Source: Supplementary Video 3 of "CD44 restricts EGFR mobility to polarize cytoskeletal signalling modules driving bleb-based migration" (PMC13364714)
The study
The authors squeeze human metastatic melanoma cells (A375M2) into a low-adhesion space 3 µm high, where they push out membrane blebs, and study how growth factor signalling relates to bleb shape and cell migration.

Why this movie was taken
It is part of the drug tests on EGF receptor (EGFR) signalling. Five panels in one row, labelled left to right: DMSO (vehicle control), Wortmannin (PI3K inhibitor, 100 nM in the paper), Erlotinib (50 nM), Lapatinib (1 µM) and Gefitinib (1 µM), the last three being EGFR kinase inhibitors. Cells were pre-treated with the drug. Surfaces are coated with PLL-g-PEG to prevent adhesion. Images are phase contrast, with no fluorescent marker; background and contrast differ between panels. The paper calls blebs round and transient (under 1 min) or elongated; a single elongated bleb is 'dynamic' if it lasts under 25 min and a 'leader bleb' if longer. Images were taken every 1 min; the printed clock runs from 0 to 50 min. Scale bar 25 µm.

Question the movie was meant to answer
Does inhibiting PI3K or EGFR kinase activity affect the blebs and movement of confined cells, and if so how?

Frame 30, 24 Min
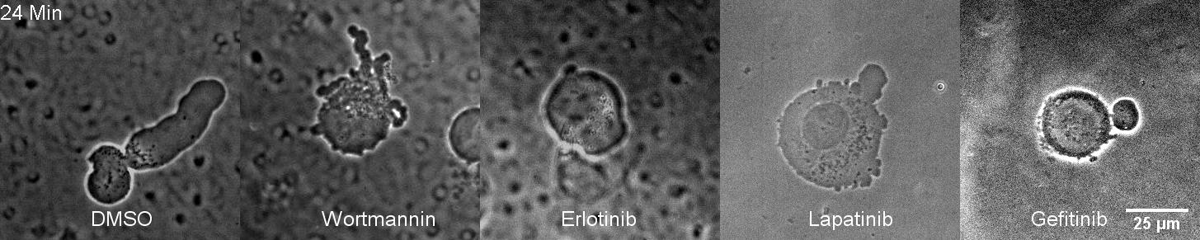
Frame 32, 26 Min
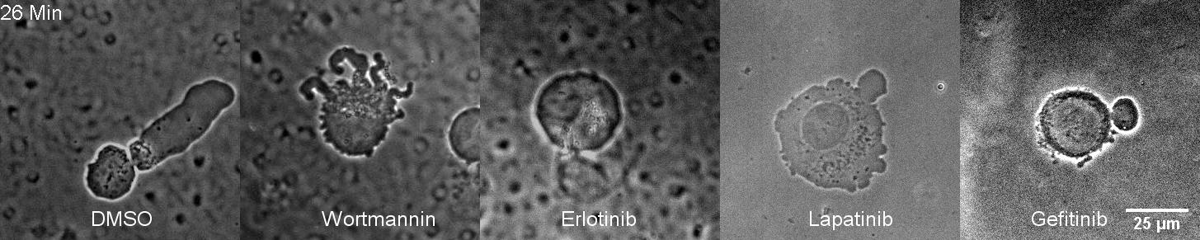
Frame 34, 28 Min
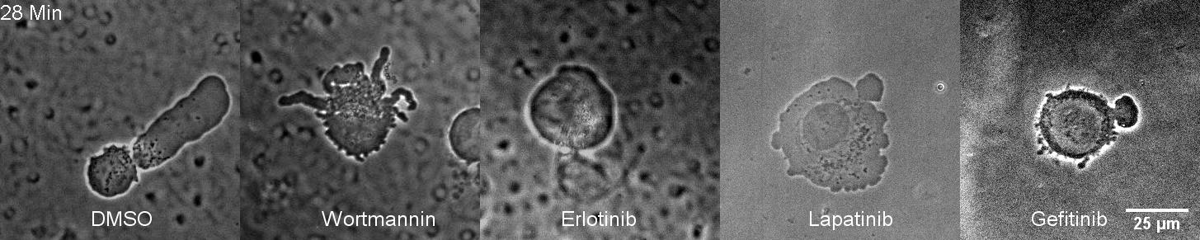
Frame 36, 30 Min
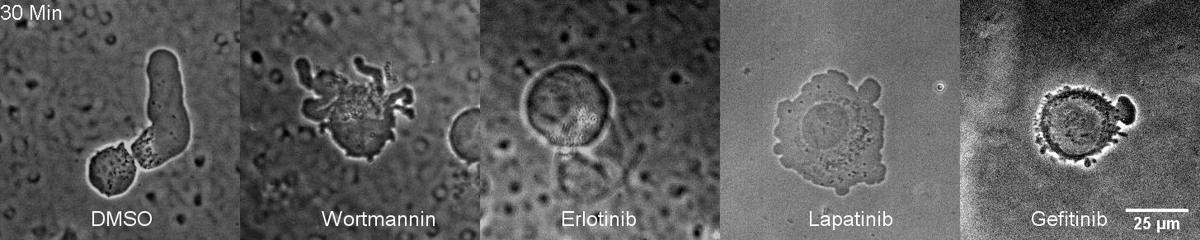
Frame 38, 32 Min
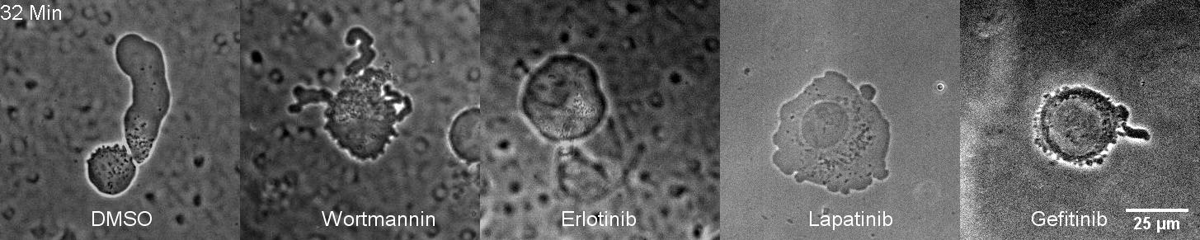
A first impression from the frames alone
Tiny long-lived rim blebs mark, minutes ahead, the places where the next large outlets open. Seen: from 24 min a small spike sits beside the squat bleb and a small dumbbell-shaped bleb sits on the lower flank; small projections remain in these regions through 25-32 min. The thin bleb that replaces the old outlet at 31-32 min arises at the first region, and the curved bleb at 34 min arises within several micrometres of the second. Inference: these may be persistent weak spots in cortex or membrane-cortex attachment, idle while the squat bleb holds the fluid and enlarged once it empties. Outlet choice would then be set before the switch and would not be a random rupture.

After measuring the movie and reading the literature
Tiny blebs do not reliably predict later outlets
In one squeezed, drug-treated melanoma cell, small rim bulges lay within about 3 micrometres of only 2 of 7 later large membrane outlets, and for one of those two the nearness was partly due to the old bleb itself, so the bulges are not shown to mark outlets in advance.

The claim needs one test: do large outlets open nearer to earlier microblebs than chance? It came out against the claim. Of 7 outlets marked in this one cell, 2 opened within 3 um of an earlier projection (lags 2-6 min), and the pooled distance is what random rim positions give (12.3 against 11.5 um, p = 0.64).

The setting is a cell squeezed flat in a non-sticky gap, relieving its pressure through blebs. One squat bleb holds for many minutes, then empties as thin blebs open elsewhere. The first reader saw tiny blebs near the future openings and proposed lasting weak spots.

The tiny blebs are real. A stalked microbleb appears on the lower flank at 24 min and is followed to 29 min; small spikes sit below the squat bleb's neck from 21-26 min. The next two openings, at 31 min (about 9 deg) and 33-34 min (about 82 deg), lie near them (2.3 and 1.7 um, joint p = 0.03). But this pair was picked after the fact, and for the first the old bleb itself counts as a neighbour; without it the strict distance is nearer 9 um, by hand from a check's lists.

Continuity also fails. The flank microbleb is two bodies at 30-31 min, only a row of small blebs at 32 min, and the large bleb begins as a fresh bulge at 33 min. On the right, older spikes remain beside the new thin bleb, which is rooted at the margin of the old neck. At one image per minute no microbleb is shown to become an outlet. A tuft on the left rim lasted over 24 min without an outlet until 42 min.

No second cell tests the idea. In the EGFR-siRNA1 cell outlets also open beside a squat bleb's neck, but the rim is already beaded with projections.

The simplest account is that small blebbing resumes as the squat bleb empties and the body enlarges (579 um2 at 24 min, 765 at 33), and a few blebs win. This is inference; the enlargement began earlier, and pressure and cortex were not imaged.

I found no analysis of outlet position in the paper. Fig. 1f labels this cell 'Lapatinib', opposite to the movie, so the drug is uncertain. Non-random bleb sites and prior local weakness are known in Dictyostelium. A fair test needs F-actin and ezrin every few seconds in many cells, scoring every outlet against shuffled positions.

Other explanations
1. Persistent weak patches that pre-select outlets (first reader), about 12%. For: first two outlets p = 0.03 and 0.01 at longer lags; a 140 deg track eventually lies near the 42 min outlet. Against: post hoc choice; first outlet's nearness depends on the old bleb; continuity broken at 30-33 min; pooled p = 0.64; 5 of 7 outlets not close.
2. Coincidence on a rim with several projections, about 23%. For: pooled null; projections put 14-26% of the rim within 2 um at 24-30 min and 33-42% at 40-44 min (looser dark threshold). Against: the flank outlet is closer than about 90% of random positions.
3. Rim material moving along the surface carries both, about 5% as main cause. Kymograph tracks slant (squat bleb about +20 to -20 deg, left tuft the other way), but flow was not measured and the fitted centre moves a few px.
4. Retraction fibres or debris: plausible for part of the left tuft, unlikely for the flank microbleb, which appears, swells and moves.

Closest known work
Nearest: PMC5532237 (opened, passages). Dictyostelium bleb sites are non-random and predicted from contour geometry and linker strain (160 and 101 blebs against random sites). Same: outlet position can be forecast and must be tested against random sites. Differs: predictor is curvature, other organism.
PMC9037949 (opened, passages): cortical gaps and myosin clusters precede blebs at high-energy sites; energy is higher next to the bleb. Same: local weakness precedes a bleb. Differs: seen by fluorescence, not as small blebs.
PMC5709380 (opened, passages): model; a weakened patch must exceed a critical size to bleb. Same: small patches can stay idle. Differs: no site memory.
PMC4522647 (opened, passages): confined A375 cells with one leader bleb have reduced body blebbing. Differs: nothing on position.
Left as new: only the idea that visible microblebs flag later outlets, which holds here for 1-2 of 7 outlets. No paper found states it (7 searches, titles and abstracts only).

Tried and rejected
Loose peak detector (prominence only): picks up halo and rim texture, 5-16 peaks per frame, chance-like distances; replaced by requiring dark signal at least 1.6 um out. Results vary with threshold: at the strictest level (z below -1) the flank precursor is missed at 27 and 28 min and the nearest detection is 20 um away. Sector maximum-length trace saturates on dark background; only flank values at 25-31 min used, checked on unrolled images. EGFR-siRNA1 contour fit is imperfect near the neck, so no p value. Display flicker as source: rejected. Lapatinib, wortmannin and starvation cells viewed, not scored. Not done: recomputing p without the old bleb; blind marking of outlets; seconds-scale tracking and cortex imaging (not possible with these data).

